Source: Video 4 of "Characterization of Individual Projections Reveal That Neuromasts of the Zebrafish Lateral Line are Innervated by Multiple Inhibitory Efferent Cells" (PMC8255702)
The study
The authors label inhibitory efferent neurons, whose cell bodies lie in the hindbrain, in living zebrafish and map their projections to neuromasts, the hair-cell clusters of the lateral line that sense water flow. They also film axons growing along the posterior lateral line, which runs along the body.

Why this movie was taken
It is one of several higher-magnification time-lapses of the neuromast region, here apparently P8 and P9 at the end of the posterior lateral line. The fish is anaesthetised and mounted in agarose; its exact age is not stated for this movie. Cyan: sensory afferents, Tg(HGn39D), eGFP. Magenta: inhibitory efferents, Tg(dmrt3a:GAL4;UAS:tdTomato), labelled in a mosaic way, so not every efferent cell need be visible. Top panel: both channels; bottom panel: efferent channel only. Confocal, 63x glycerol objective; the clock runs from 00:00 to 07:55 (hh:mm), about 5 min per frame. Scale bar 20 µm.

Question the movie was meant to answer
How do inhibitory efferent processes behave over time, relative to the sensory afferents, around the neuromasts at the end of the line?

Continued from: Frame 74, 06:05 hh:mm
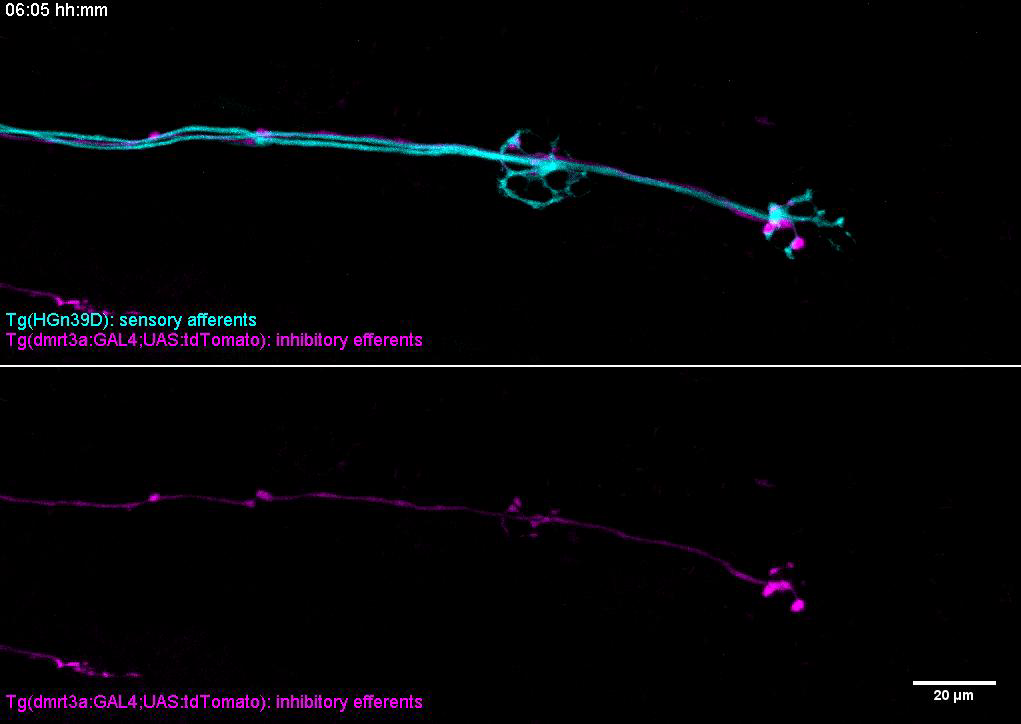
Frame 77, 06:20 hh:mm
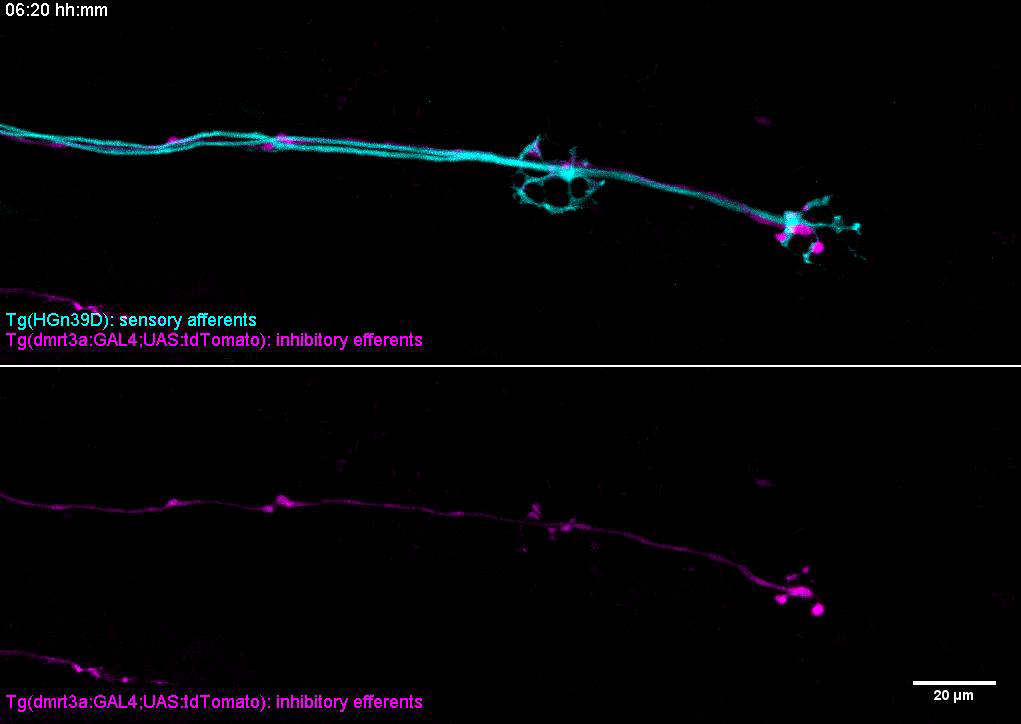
The efferent axon is splitting its terminal at the last neuromast into more distinct swellings. The base refills to a thick arch by 06:10-06:15. By 06:20 its near lobe has shrunk and separated, about 1 µm farther out than at 06:05, leaving a smaller bulb apart from a compact base. The older bulb keeps its place relative to the afferents, so this is local remodeling, with cytoplasm or membrane probably partitioned between swellings and the shaft. The transient refilling argues against the base simply being pruned away.

The near lobe lies along an afferent twig that has returned toward the free twig by 06:15, partly rebuilding the smallest loop. The opening seen earlier was therefore brief, or that strand had left the imaged depth.

At the first neuromast, the faint efferent process extends roughly 4 µm along the lower afferent loops and ends in a small bead, supporting the reading of a new probe. Other collaterals and the shaft beads hold position.

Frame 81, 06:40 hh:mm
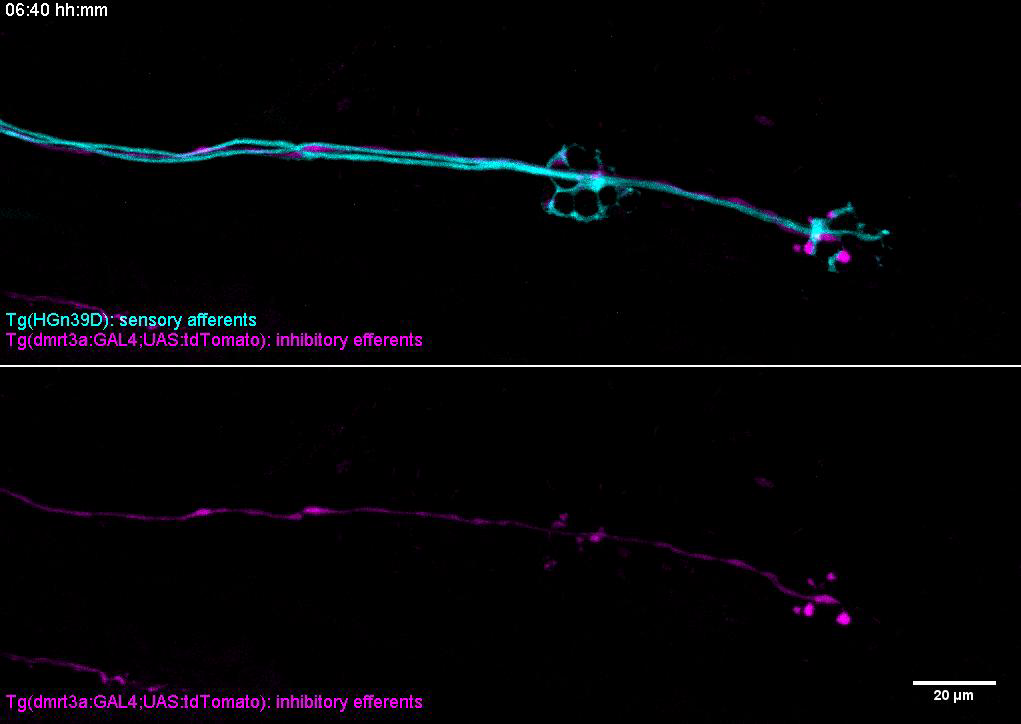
The efferent axon continues to parcel its terminal at the last neuromast into small swellings, without lengthening its main branch. After correcting for tissue shift, the older bulb moves less than 1 µm, while the base thins to a narrow arch. The near lobe becomes two-lumped by about 06:30, and by 06:40 a smaller bead sits roughly 3 µm farther out. Probably the base is passing cytoplasm and membrane into a short, beaded side branch, although shedding of a fragment cannot be excluded because the link to the small bead is not resolved.

The last neuromast's smallest afferent loop is open again, yet the efferent swellings remain beside the surviving twigs, so they do not depend on a closed loop.

At the first neuromast, the new efferent probe holds its place and its end bead enlarges; the other collaterals also persist. Nearby afferents nearly close the upper loop and sharpen a strand dividing the lower ones. The rounded shaft beads relax into spindles, which argues against progressive axon damage.

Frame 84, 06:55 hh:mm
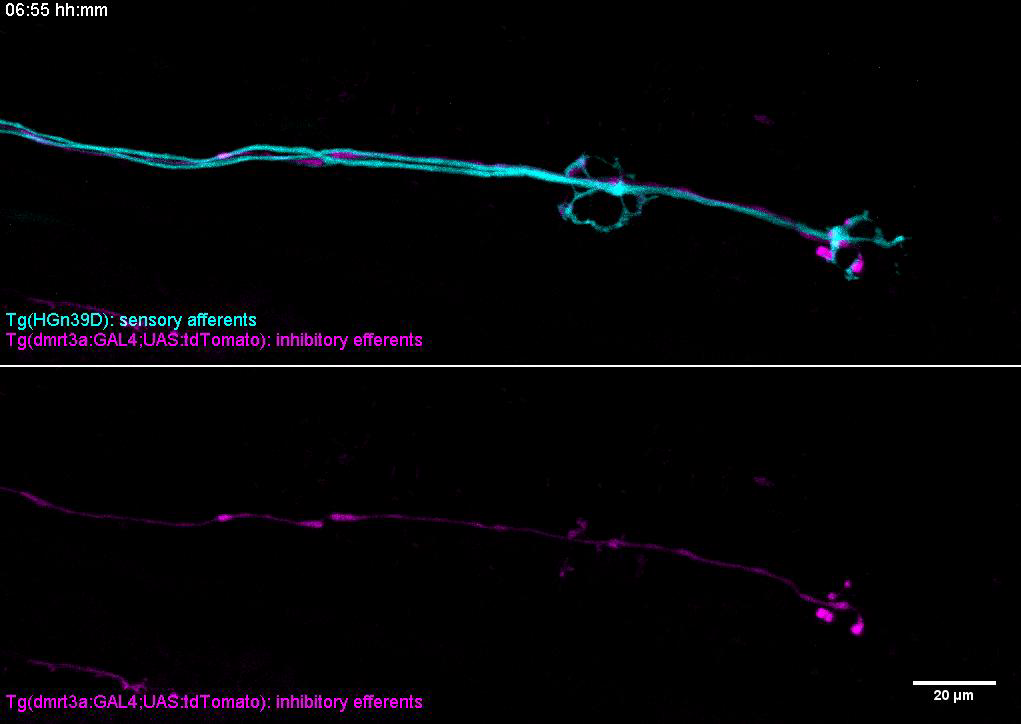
The efferent axon is redistributing its terminal contents again, and the smallest parcels prove temporary. At the last neuromast, the near side branch is a row of two or three beads at 06:45, then draws together by 06:50-06:55 into one thick swelling about where the lobe and outer bead had been. This makes the shedding considered at 06:40 less likely: the bead was probably joined to the lobe by a thin neck, and cytoplasm and membrane flowed back together. Meanwhile the arched base becomes smaller, and the older bulb elongates and slides about 1.5-2 µm sideways, staying as far from the afferent base as before once tissue shift is removed. Two main swellings therefore remain, with no net outgrowth.

At the first neuromast, the afferents lose the strand dividing the lower loops, leaving one larger loop, unless it left the imaged depth. The efferent collaterals hold position despite this, so they do not depend on that strand. A shaft swelling near the bundle crossing also brightens beside its neighbour, consistent with continuing movement of material along the axon.

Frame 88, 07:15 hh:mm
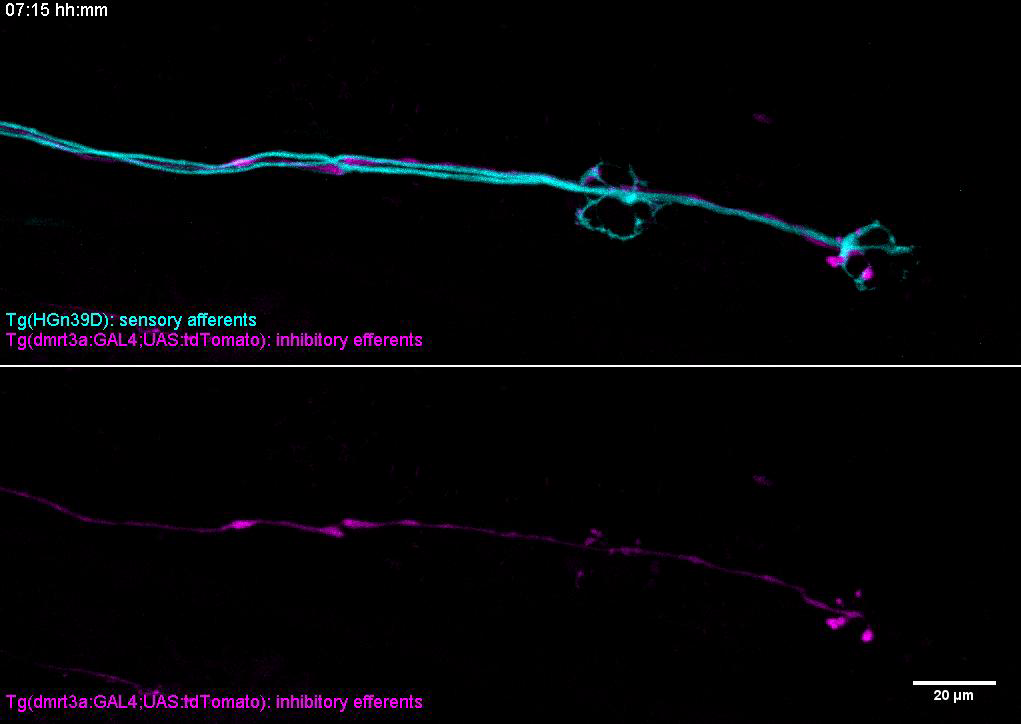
The efferent axon is mostly holding its terminal pattern in this interval. At the last neuromast, the older bulb and the beaded side process keep their places once tissue shift is removed. The near swelling divides into two touching beads by 07:00 and they stay together through 07:15. Together with the merging at 06:55, this suggests that one branch ending repeatedly gathers and divides its contents, rather than adding boutons one by one.

The afferents change more. By 07:15 the upper twig curves across to the distal twig, nearly closing the upper loop, and a proximal strand again reaches the free twig beside the efferent bulb. Efferent swellings thus hold position while loops around them open and close.

At the first neuromast, the collaterals persist but dim, and the shaft swelling beside them spreads into several small lumps. Farther back, the large swellings keep their places along the nerve while a small one brightens about 15 µm tailward of the bundle crossing. Contents are probably being redistributed along the axon, but no swelling travels.

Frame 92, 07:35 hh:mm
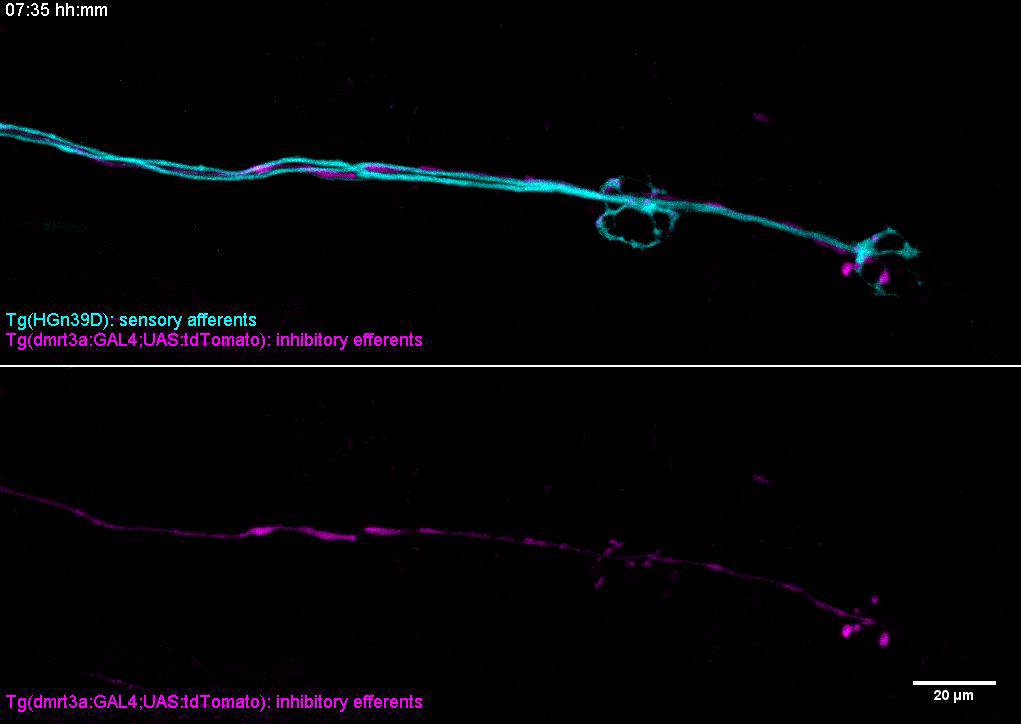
The efferent axon has settled into a stable layout at both neuromasts and mainly shifts material within it. At the last neuromast, the older bulb and beaded side process stay within about 1 µm of their places relative to the afferents. The paired near beads become one large and one small bead without merging, a milder version of their earlier exchange of contents, so the main branch has still not lengthened.

Along the shaft, the rounder swelling at the bundle crossing stretches into a spindle, the one ahead of it elongates without moving by more than about 1 µm, and a small swelling sharpens just before the first neuromast by about 07:25. Cytoplasm or membrane is probably still being redistributed, by filling and emptying fixed sites rather than by swellings moving toward the branches. The first neuromast's collaterals persist, so their dimming at 07:15 was not the start of withdrawal.

The afferents stay more dynamic: the last neuromast's upper loop closes by 07:35, and the first neuromast's lower loop becomes more complete. The efferent swellings hold through both changes, though synapses cannot be judged.

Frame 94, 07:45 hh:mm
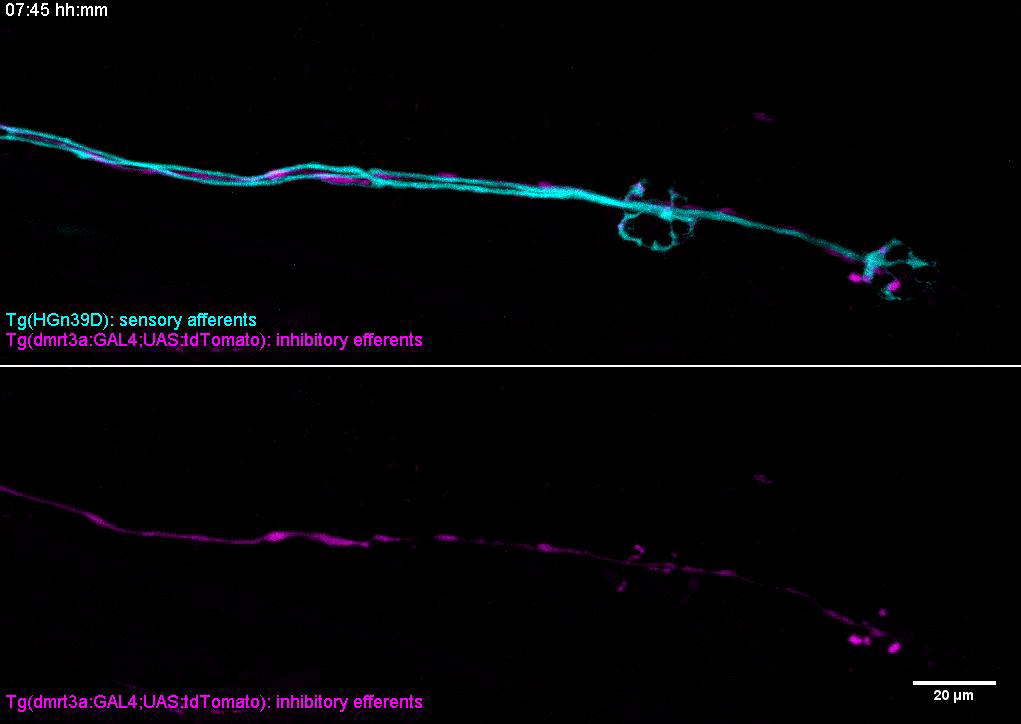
The efferent axon keeps its terminal layout while material shifts along its shaft. At the last neuromast, the older bulb, paired near beads and side-process tip all follow the tissue shift to within about 1 µm, so the branch neither grows nor withdraws. The first neuromast's collaterals also persist.

Along the shaft, the spindle just past the bundle crossing dims and shortens. The next swelling becomes distinct by 07:40 without changing place, and the one before the first neuromast brightens. A new swelling also forms far back toward the hindbrain. Cytoplasm or membrane is probably filling some sites as it leaves others, since no swelling can be followed travelling along the axon.

The last neuromast's afferents reopen or thin the upper loop that had closed at 07:35, so that closure was brief, unless the strand left the imaged depth. The neuromasts also lie roughly 2.5 µm closer together; axon and afferents shift together, suggesting tissue deformation rather than axon retraction.

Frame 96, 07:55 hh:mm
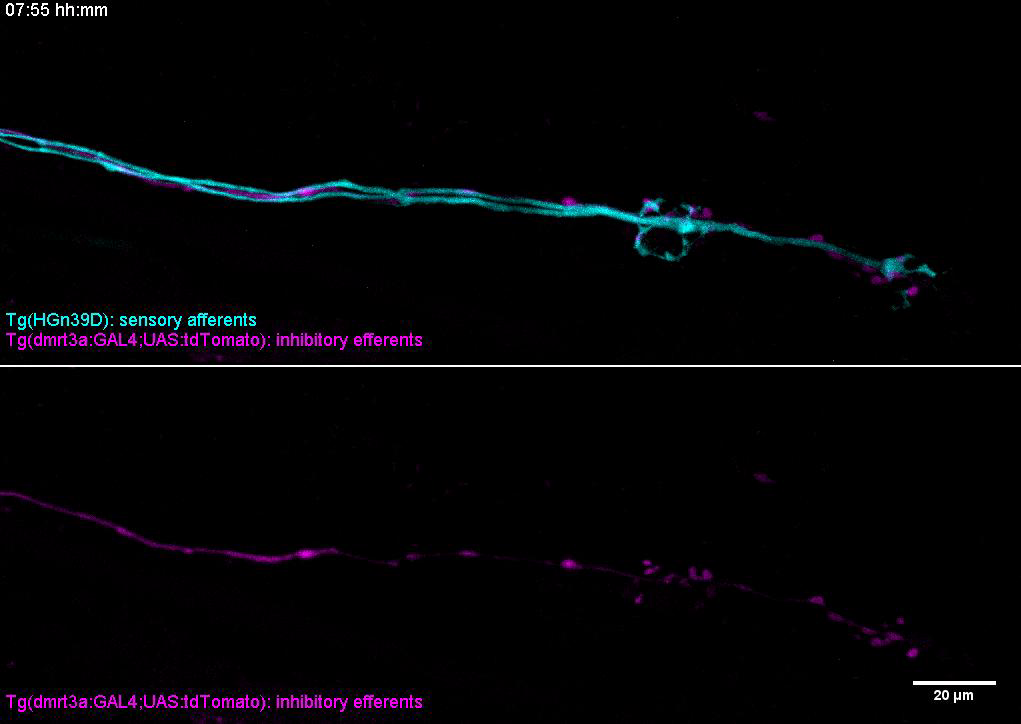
The efferent axon ends the movie more beaded along its last stretch, just as the end of the line appears to leave the imaged depth. At the first neuromast, a faint collateral on the tailward side becomes a bright pair of beads by 07:55, reaching roughly 3 µm farther once tissue shift is removed, while the adjacent shaft swelling fades. At the last, the paired near beads fuse by 07:50, then break into dimmer lumps, and the older bulb stays within about 1 µm of its place. Upstream, the long swelling beside the bundle crossing empties by 07:50 and rounded beads sharpen before each neuromast. Cytoplasm or membrane is probably being reallocated, though marked beading can also signal axon damage [PMC12114523].

The last arbor's afferent signal falls by about 40% in these 10 minutes while the first arbor's drops by less than 10%. Its missing upper loop and the dimmer efferent lumps therefore probably reflect lost depth more than retraction. The first arbor's lower loop becomes smaller, yet the efferent terminals persist.

Overall, one labelled axon follows the existing afferents, passes the first neuromast, stops at the last, and forms beaded branches at both. Whether these make synapses on hair cells remains untested.

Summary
Lateral line hair cells, unlabelled here, signal water flow through afferents. In other work, hindbrain efferents damp those cells during swimming [PMC8545859]. Here the afferents already reach both neuromasts at 00:00, while the only labelled axon on this nerve ends about 50 µm short of the first. After a 15-20 minute lag it grows along the afferent bundle at roughly 45 µm per hour, passes the first neuromast between 01:00 and 02:00, slows near the second and enters it by about 03:10. Its tip then pauses, and by 03:50 extends only about 4 µm further along an afferent loop. At the first neuromast, short collaterals start by 02:15-02:45 and grow and multiply from about 04:10. After about 04:50 the main terminal barely lengthens and its contents divide, merge and shift among bouton-like swellings until 07:55. Throughout, afferent twigs open and close loops. Probably actin-driven protrusion leads the axon, with cytoplasm and membrane following, and the axon changes from mainly elongating to arborising around the time it meets its last target.

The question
The movie answers this partly. An efferent axon grows along existing afferents (00:00-03:10), passes one neuromast, stops at the last (03:20), and forms beaded branches beside afferent twigs at both (04:50, 05:45, 07:55). It shows clearly that afferents precede this axon and that its main terminal persists while nearby afferent loops come and go (06:05-07:35). It cannot show that the afferents guide the axon, since unlabelled glia could do so, or that the beads are synapses, because hair cells and synaptic proteins are not labelled. Only one axon was followed and mosaic labelling could hide earlier efferents. A second tdTomato process off the nerve (clear by 05:45) shows that tdTomato alone does not identify a lateral line efferent. In the last 10 minutes the last neuromast seems to leave the imaged depth, so losses there are unreliable.

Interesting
1. The axon's collaterals at the first neuromast begin while its tip is still travelling (about 3 µm by 02:15, 4.5 µm on the other side by 02:45), but most growth follows arrival at the last (from 04:10). Arrival is therefore not needed to start branches; it might promote them, or local cues might act slowly. In another time-lapse of this study, an axon with collaterals at a neuromast was apparently still elongating beyond it. The order is clear, its cause uncertain. Test: laser-ablate the last neuromast before arrival and time the branching.

2. Swellings along the new shaft appear behind the tip and then fade or refill at nearly fixed places, and the two most lasting keep within about 2 µm for hours, while terminal beads merge and divide (06:40-06:55). This resembles the focal inflation and deflation described in zebrafish touch axons more than travelling swellings [PMC12114523]. I am fairly confident that these swellings stay put, less so of what fills them; the beading at 07:55 could also reflect light stress. Test: photoconvert one swelling, track mitochondria and vesicles, and repeat with less light.

3. Efferent swellings persist beside afferent loops that open and close. Their anchor may be hair or support cells rather than intact loops. I am fairly confident of persistence, much less of the anchor. Test: label hair cells and synapses, then ablate afferents or hair cells separately.

